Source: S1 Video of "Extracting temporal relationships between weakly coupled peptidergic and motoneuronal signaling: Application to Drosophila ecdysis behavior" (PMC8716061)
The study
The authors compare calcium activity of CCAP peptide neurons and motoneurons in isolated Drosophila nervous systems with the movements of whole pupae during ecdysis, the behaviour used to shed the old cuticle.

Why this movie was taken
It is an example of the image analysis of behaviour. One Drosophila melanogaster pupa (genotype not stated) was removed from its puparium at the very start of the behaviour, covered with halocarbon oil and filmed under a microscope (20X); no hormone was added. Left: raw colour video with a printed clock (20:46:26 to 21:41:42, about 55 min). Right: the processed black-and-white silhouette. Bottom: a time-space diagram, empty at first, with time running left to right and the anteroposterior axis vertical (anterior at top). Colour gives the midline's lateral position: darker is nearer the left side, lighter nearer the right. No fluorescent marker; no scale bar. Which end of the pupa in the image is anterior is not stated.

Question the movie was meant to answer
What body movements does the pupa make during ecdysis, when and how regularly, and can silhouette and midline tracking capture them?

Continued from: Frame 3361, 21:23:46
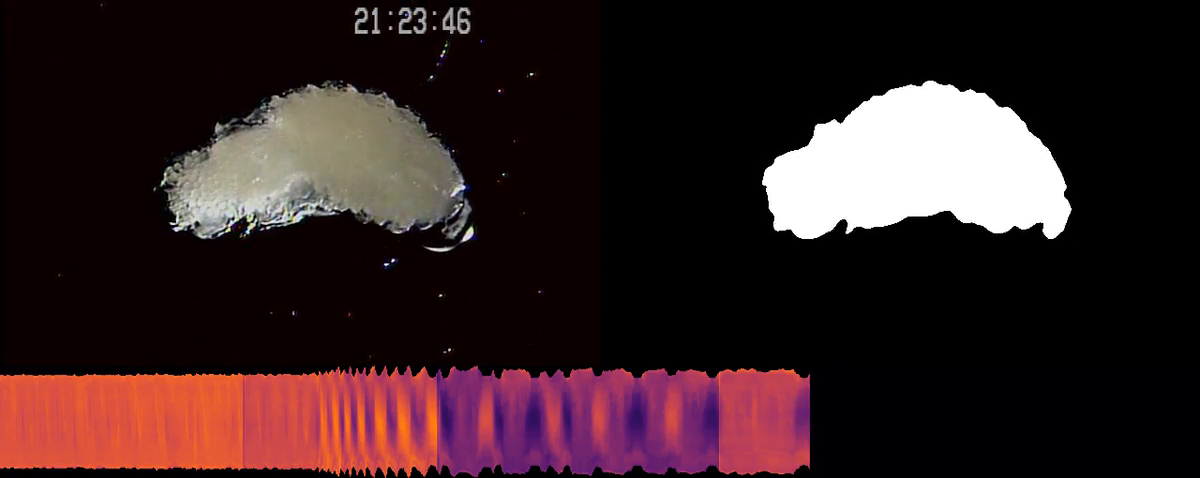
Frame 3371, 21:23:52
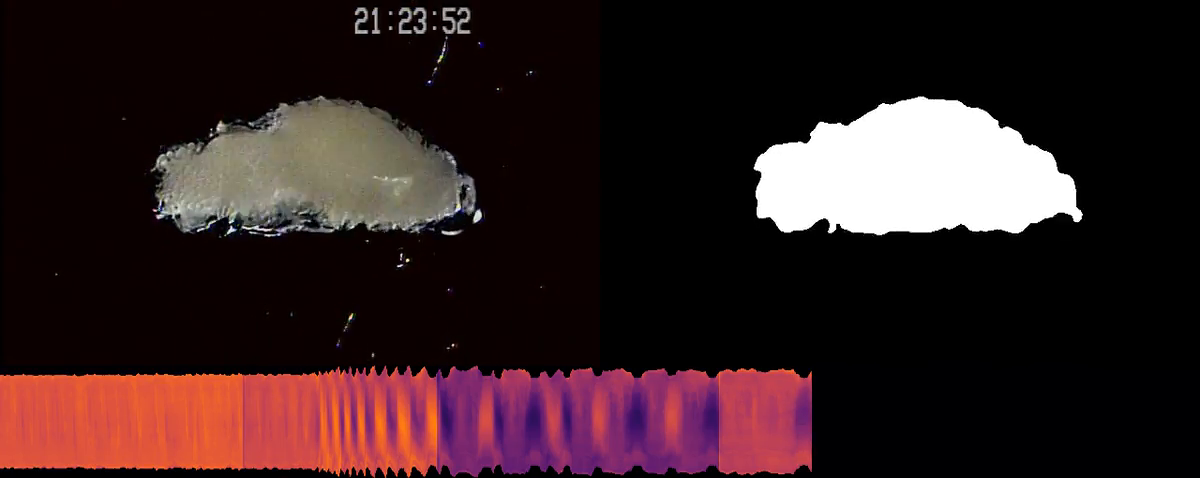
The pupa is letting go of its deep bend, losing about 40% of its depth within about 6 s. The inner flank goes from concave to nearly flat, and the body spans roughly 7% more end to end. Body-wall muscles on that side have probably lost their drive together, letting hemolymph pressure and the stretched cuticle straighten the body. Such quick release is not special to these late bends; the rapid early swings also relaxed within seconds. What has changed is that the bend is first held for about half a minute.

This time both ends uncurl relative to mid-body, the non-pale end somewhat more, so release need not start at one end. The outer flank flattens toward the non-pale end but still bulges at mid-body. Contraction of the opposite side could help, and passive recoil explains the shape equally well. The last such release led to a straight spell, and the map has grown too little to show what follows this one.

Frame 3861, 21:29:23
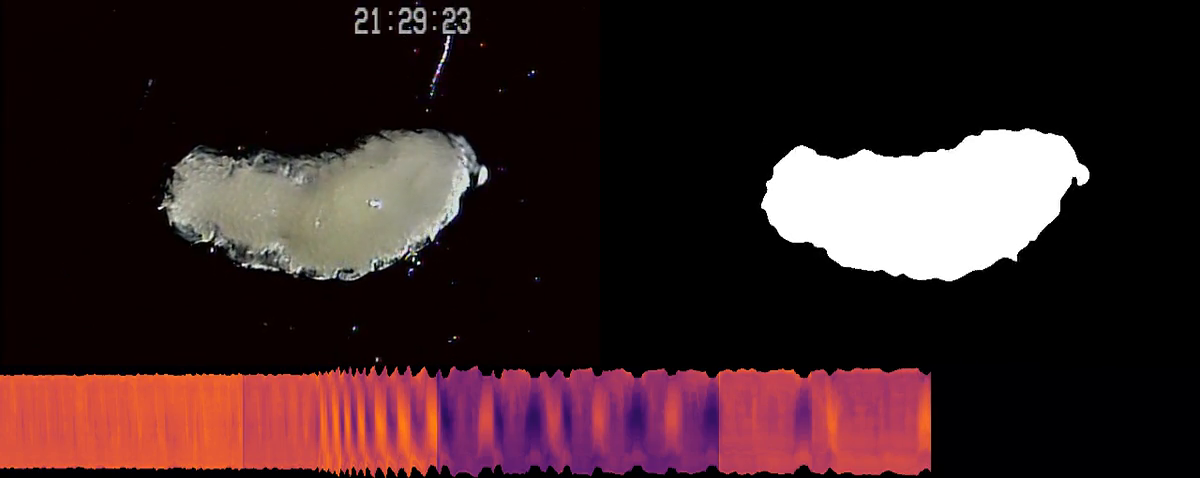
The pupa hands over to its other side this time: it is straight within seconds of 21:23:52 and bends deeply the opposite way by 21:24:45. The handover takes about a minute, and the midline map shows it as a dark band followed closely by a light one. Contraction starting on the opposite side may therefore have helped the straightening.

The pupa is then nearly straight from about 21:25:10 to 21:28:29. It tapers on both flanks toward the non-pale end and shortens by about 6% around 21:27:20, recovering within half a minute. This fits the bilateral compression seen earlier, although the retracted tip flap accounts for part of the shortening. By 21:28:58 it bends again to the same side as at 21:24:45, about 4.2 minutes later.

As after 21:19:40, swinging restarts on the side last used. The motor circuits may now run in brief bouts, alternating sides within a bout and pausing between bouts, perhaps as peptide modulation wanes. Two such restarts are weak evidence.

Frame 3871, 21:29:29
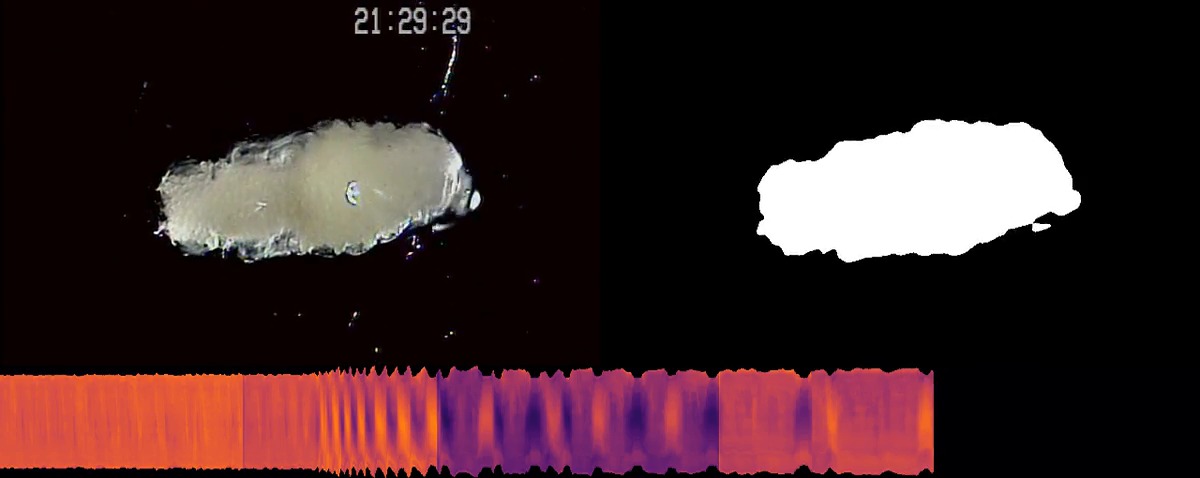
The pupa releases this bend almost completely within about 6 s, so the muscles holding a bend again seem to switch off quickly even though bends start minutes apart. Mid-body and both ends move back toward a common line, and the formerly concave flank now bows outward.

The opposite flank flattens and cuts inward toward the non-pale end, which turns slightly to that side. This goes a little past straight, so body-wall muscles there have probably begun contracting as the first side relaxes, a possible handover. The release at 21:23:52 lengthened the body end to end by roughly 7%, but here its span stays almost the same, which also fits active shortening rather than recoil alone. Pressurised hemolymph filling the slackened flank could still explain part of the shape.

The map has barely grown, so it cannot yet show whether a full opposite bend follows.

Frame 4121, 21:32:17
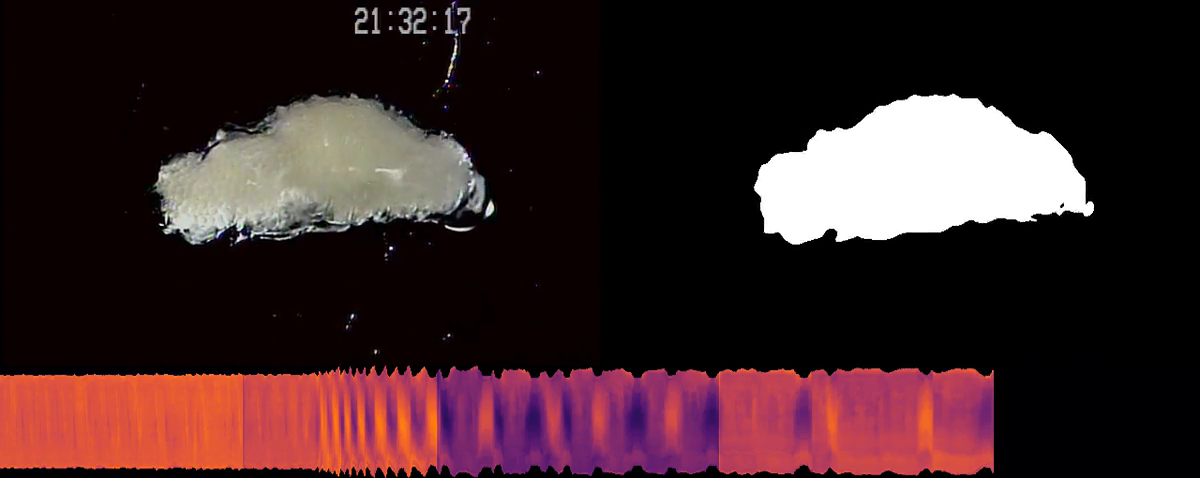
The pupa completes the handover suspected at 21:29:29, but slowly: a deep opposite bend comes only at about 21:31:40, roughly 2.7 minutes after the last bend peaked, against roughly one minute or less in the previous pair. The midline map darkens gradually toward its end, confirming the change of side.

Recruitment probably begins near the non-pale end, where the flank was cutting in at 21:29:29 and both flanks taper by 21:29:59. By 21:30:23 that flank bulges again near the tip while a shallow dent sits closer to mid-body, fitting contraction spreading toward the pale end. The body stays at about half the final bend for nearly two minutes, then deepens within about 10 s around 21:31:30. The inner flank creases and the body's span shortens by about 14%. Motoneuron drive on this side thus probably stays weak, then rises abruptly. The bend is held for about 30 s, and by 21:32:17 the inner flank is nearly flat and the span has recovered, though the outer mid-body still bulges.

This fits alternation within a bout, but the long gap blurs my distinction between bouts and pauses. Waning peptide modulation remains a guess.

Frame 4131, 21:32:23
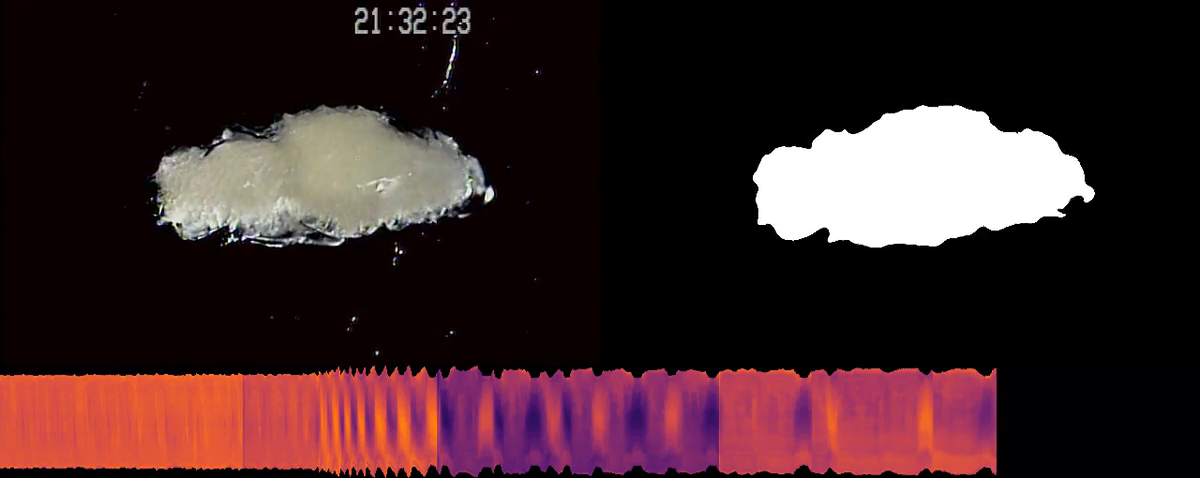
The pupa finishes straightening from its deep bend: within these 6 s, the formerly inner flank goes from nearly flat to bowed outward and the mid-body bulge on the outer flank sinks. The non-pale tip swings back toward the body's midline. The body's span had already recovered by 21:32:17 and now hardly changes. Release here therefore probably took more than one step, with most lengthening first and realignment after, over nearly 20 s in all.

The outer flank also dips more clearly between mid-body and the non-pale end, where both flanks now taper. Body-wall muscles on that side may have begun contracting as the other side relaxes, as at 21:29:29. Bilateral contraction fits the taper too, and hemolymph refilling the slack flank could explain its bowing passively.

The body is close to straight and the map has barely grown, so a new bend cannot be told from a pause.

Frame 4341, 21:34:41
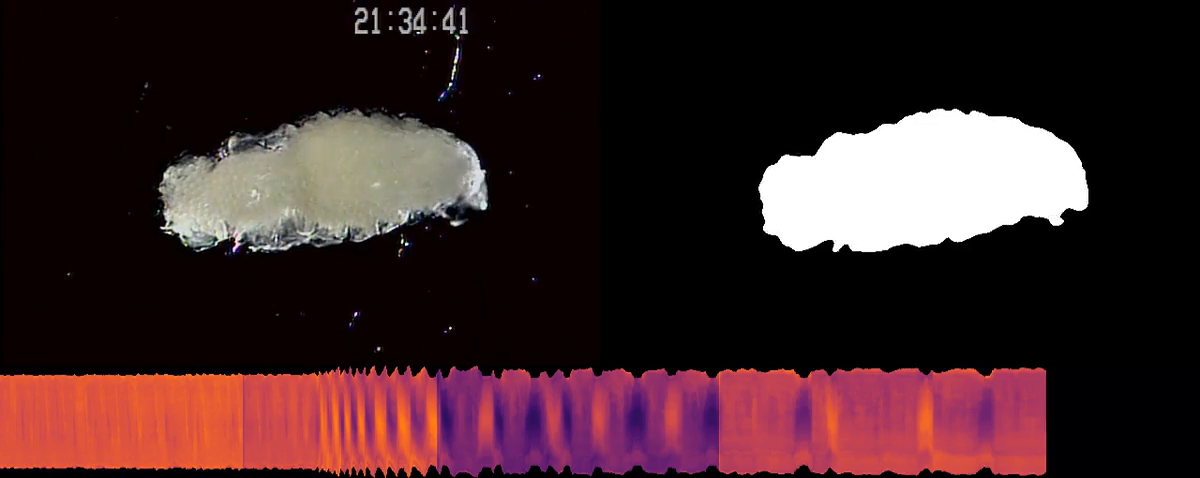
The pupa enters another pause: for over 2 minutes no deep bend forms, and after its last dark band the midline map stays almost even. The possible opposite-side contraction at 21:32:23 did not lead to a bend, because the dip near the non-pale end fills out by 21:32:47.

The muscles are probably not silent. Between 21:32:23 and 21:32:47 the mid-body bulge flattens as the non-pale end broadens; the bulge returns by 21:33:11 and flattens again by 21:33:35. Intermittent contraction near that end probably moves hemolymph to mid-body and lets it flow back. This largely escapes the midline readout, which registers left-right imbalance.

By 21:34:41 the non-pale end turns slightly toward the side of the last bend, its tip flap draws in and the body is about 5% shorter than 20 s before. This may start a same-side bend, as after earlier pauses, or another two-sided compression.

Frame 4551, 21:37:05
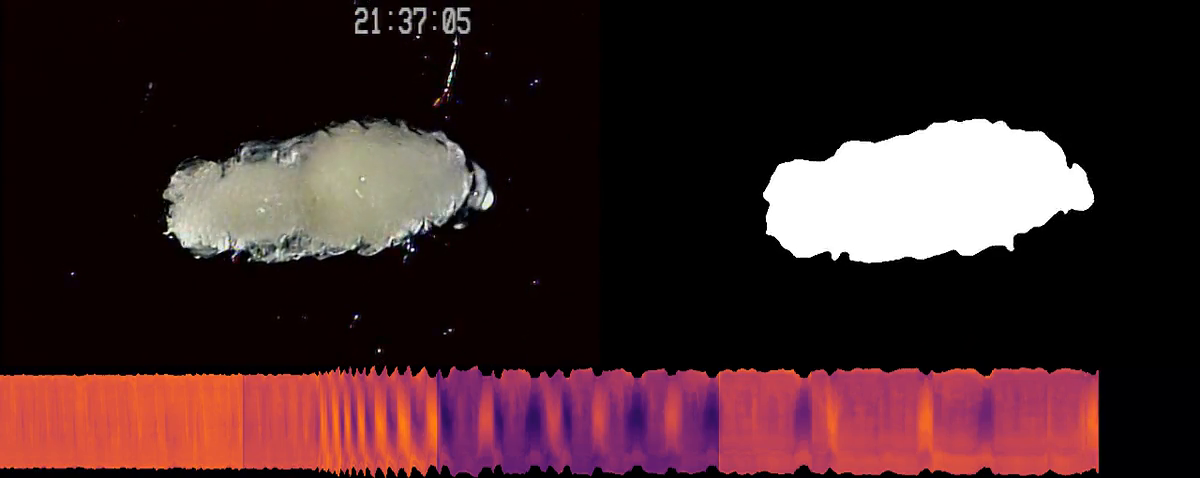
The pupa first squeezes itself short and then ends its pause with one deep bend. From 21:34:47 to 21:34:58 the body is about 10% shorter than at 21:34:22, its non-pale end blunt and the tip flap drawn in, yet it stays nearly straight; by 21:35:29 it has lengthened fully again. Muscles on both sides probably contract together, as in the stretch-compressions of post-ecdysis (PMC8331185). So what looked like a same-side bend starting at 21:34:41 was the onset of this compression.

The deep bend that follows goes to the side opposite the last one, about 5 minutes later, so swinging does not always restart on the side last used. The midline map adds a single light band. By 21:35:53 the non-pale end has swung toward the coming bend while the pale half hardly changes; the inner flank is flat by 21:36:17, and the pale end joins the curl only by 21:36:41. Contraction thus probably starts near the non-pale end and spreads. The body is nearly straight again by 21:37:05.

The muscles still bend the body deeply, so central drive is probably rarer rather than weaker. Opposite-side contraction or recoil could explain the straightening.

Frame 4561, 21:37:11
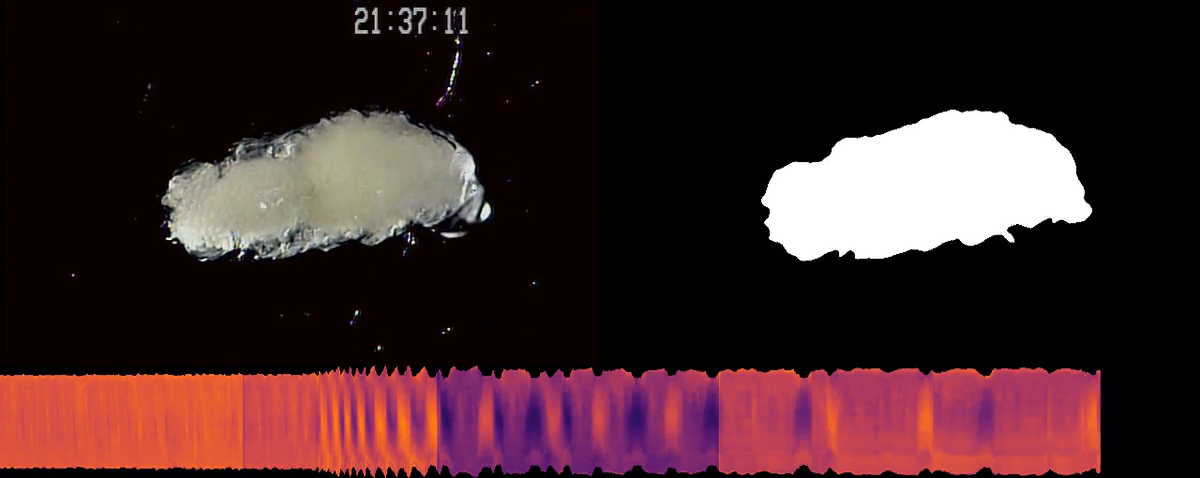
The pupa carries its straightening past the midline: the non-pale end turns within about 6 s toward the side opposite its last bend. The formerly concave flank bows out further, while the other flank flattens and cuts in slightly near that end. The pale half hardly changes. Body-wall muscles on this second side have probably begun contracting locally near the non-pale end, displacing hemolymph into the slack flank. This makes opposite-side contraction somewhat more likely than recoil alone as a cause of the straightening at 21:37:05, although recoil of the pressurised body could still contribute. The body's span stays almost the same, so this is mainly turning rather than lengthening.

A similar turn at 21:29:29 led slowly to a full opposite bend, whereas the suspected start at 21:32:23 led to none, so a completed handover cannot be assumed. The midline map has barely grown.

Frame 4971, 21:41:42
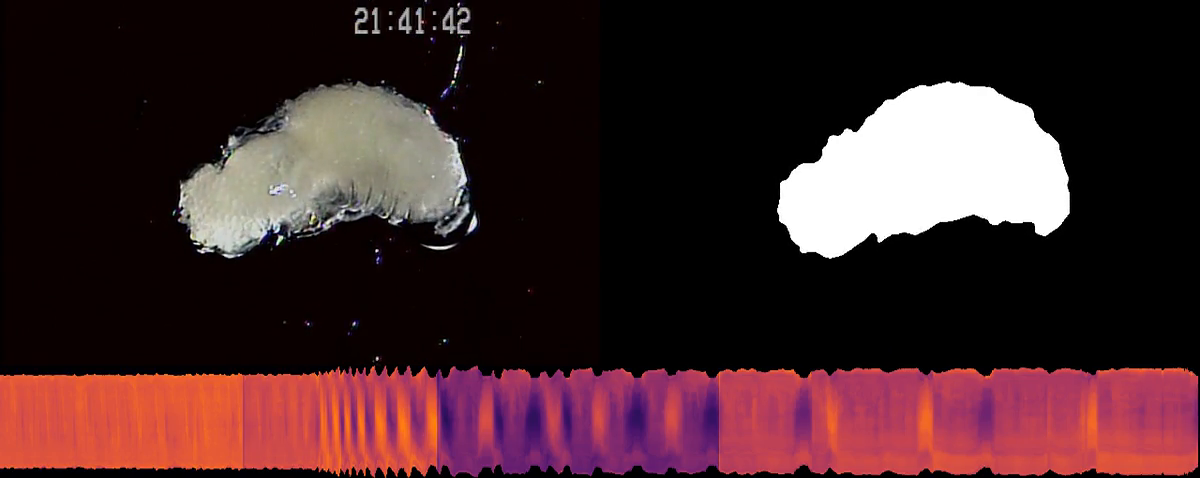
The pupa bends deeply to the side opposite its last bend, but only after about 5 minutes, so its motor circuits still alternate at very long intervals. The turn at 21:37:11 was not a direct handover: the non-pale end is back near straight by 21:37:53.

The side that will bend is tried more than once first. From 21:38:53 to 21:39:10 its flank is drawn in at mid-body, giving about half the depth of a full bend, and then relaxes. At 21:39:23 both flanks taper near the non-pale end and mid-body bulges, fitting bilateral contraction that pushes hemolymph forward if the pale end is anterior. Weaker one-sided pulls recur at about 21:40:04 and 21:41:04. By 21:41:33 the flank is deeply concave, and at 21:41:42 it is finely creased and the body's span about 14% shorter. Creasing fits active shortening by body-wall muscles on that side.

Deep bends to this side are now about 10 minutes apart, against about 30 s when swinging began, yet still deep. Less frequent central drive remains likelier than simple fatigue, though its link to peptide modulation is untested here. The map records the slowing, only begins to darken for this final bend, and poorly registers bilateral squeezes.

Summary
In other work, ecdysis-triggering hormone recruits peptidergic neurons, including CCAP neurons, whose signals reshape motoneuron output. Body-wall muscles then bend and squeeze the hemolymph-filled body. Only this mechanical output is visible here.

The pupa was nearly straight at 20:46:26. Until about 21:00:45 it made small pre-ecdysis contractions that alternated between flanks and travelled from the non-pale to the pale end (20:52:32-20:52:50). It then switched to deep left-right swings, with cycles lengthening from about 30 s to 85-90 s by 21:07. Within the first minute of swinging the body became about 15-17% longer at the pale end, cream tissue filled that end, and the gain lasted. This fits head eversion, with the pale end anterior, although no head outline was resolved.

After 21:07 the bends became slower and irregular. Same-side bends were about 1.3-3.2 minutes apart near 21:09-21:16 and about 10 minutes apart on the last side used. Straight spells between them included two-sided compressions that shortened the body by about 5-10% (21:20:22, 21:21:46, 21:34:47), probably post-ecdysis movements. The muscles still bent the body deeply at 21:41:42, so central drive probably became rarer rather than weaker.

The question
The movie answers most of it. It clearly shows weak, frequent, alternating contractions, then from about 21:01 strong rhythmic swings (map at 21:06:39), then increasingly sparse bends (map at 21:41:42). The midline map captures the onset, alternation, slowing and travel of the swings well.

It captures other features less well. Pre-ecdysis bends leave faint bands, bilateral squeezes barely register, and the final bend has only begun to show. Baseline jumps near 20:57:37, 21:06:36 and 21:19:37 are movements of the whole field, because particles in the oil move with the body; absolute values cannot be compared across them. The silhouette includes loose cuticle (21:32:17). The map draws the pale end at its bottom, which conflicts with the lengthening and the wave direction if its top is anterior, so orientation is inferred. The onset of post-ecdysis remains uncertain, and this is one animal.

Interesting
First, bends become rare yet stay deep. The circuits that start a bend may be modulated separately from those setting its strength. I am confident of the slowing, not its cause; oil, exposure or fatigue could contribute. Test it by recording muscle activity, and by silencing CCAP neurons after swinging begins.

Second, relaxation stays fast while waiting and holding lengthen. Bends lose the middle half of their depth in about 2-13 s throughout, but are held for about 10 s at swing onset and 20-50 s later, and some late bends build for a minute or more (21:18:00-21:19:04, 21:29:34-21:31:40). Motoneuron drive may end abruptly, with opposite-side contraction or recoil assisting. The timing is well supported, its mechanism is not. Muscle calcium imaging on both sides would separate these.

Third, rolling contractions and early swings run from the non-pale to the pale end, just as the pale end fills and lengthens. Posterior-to-anterior recruitment could pump hemolymph headward and evert the head. I am confident of the early direction and the lengthening, and less sure of the direction in late bends. Test it with segmental muscle imaging, injected hemolymph tracers and head-end views.

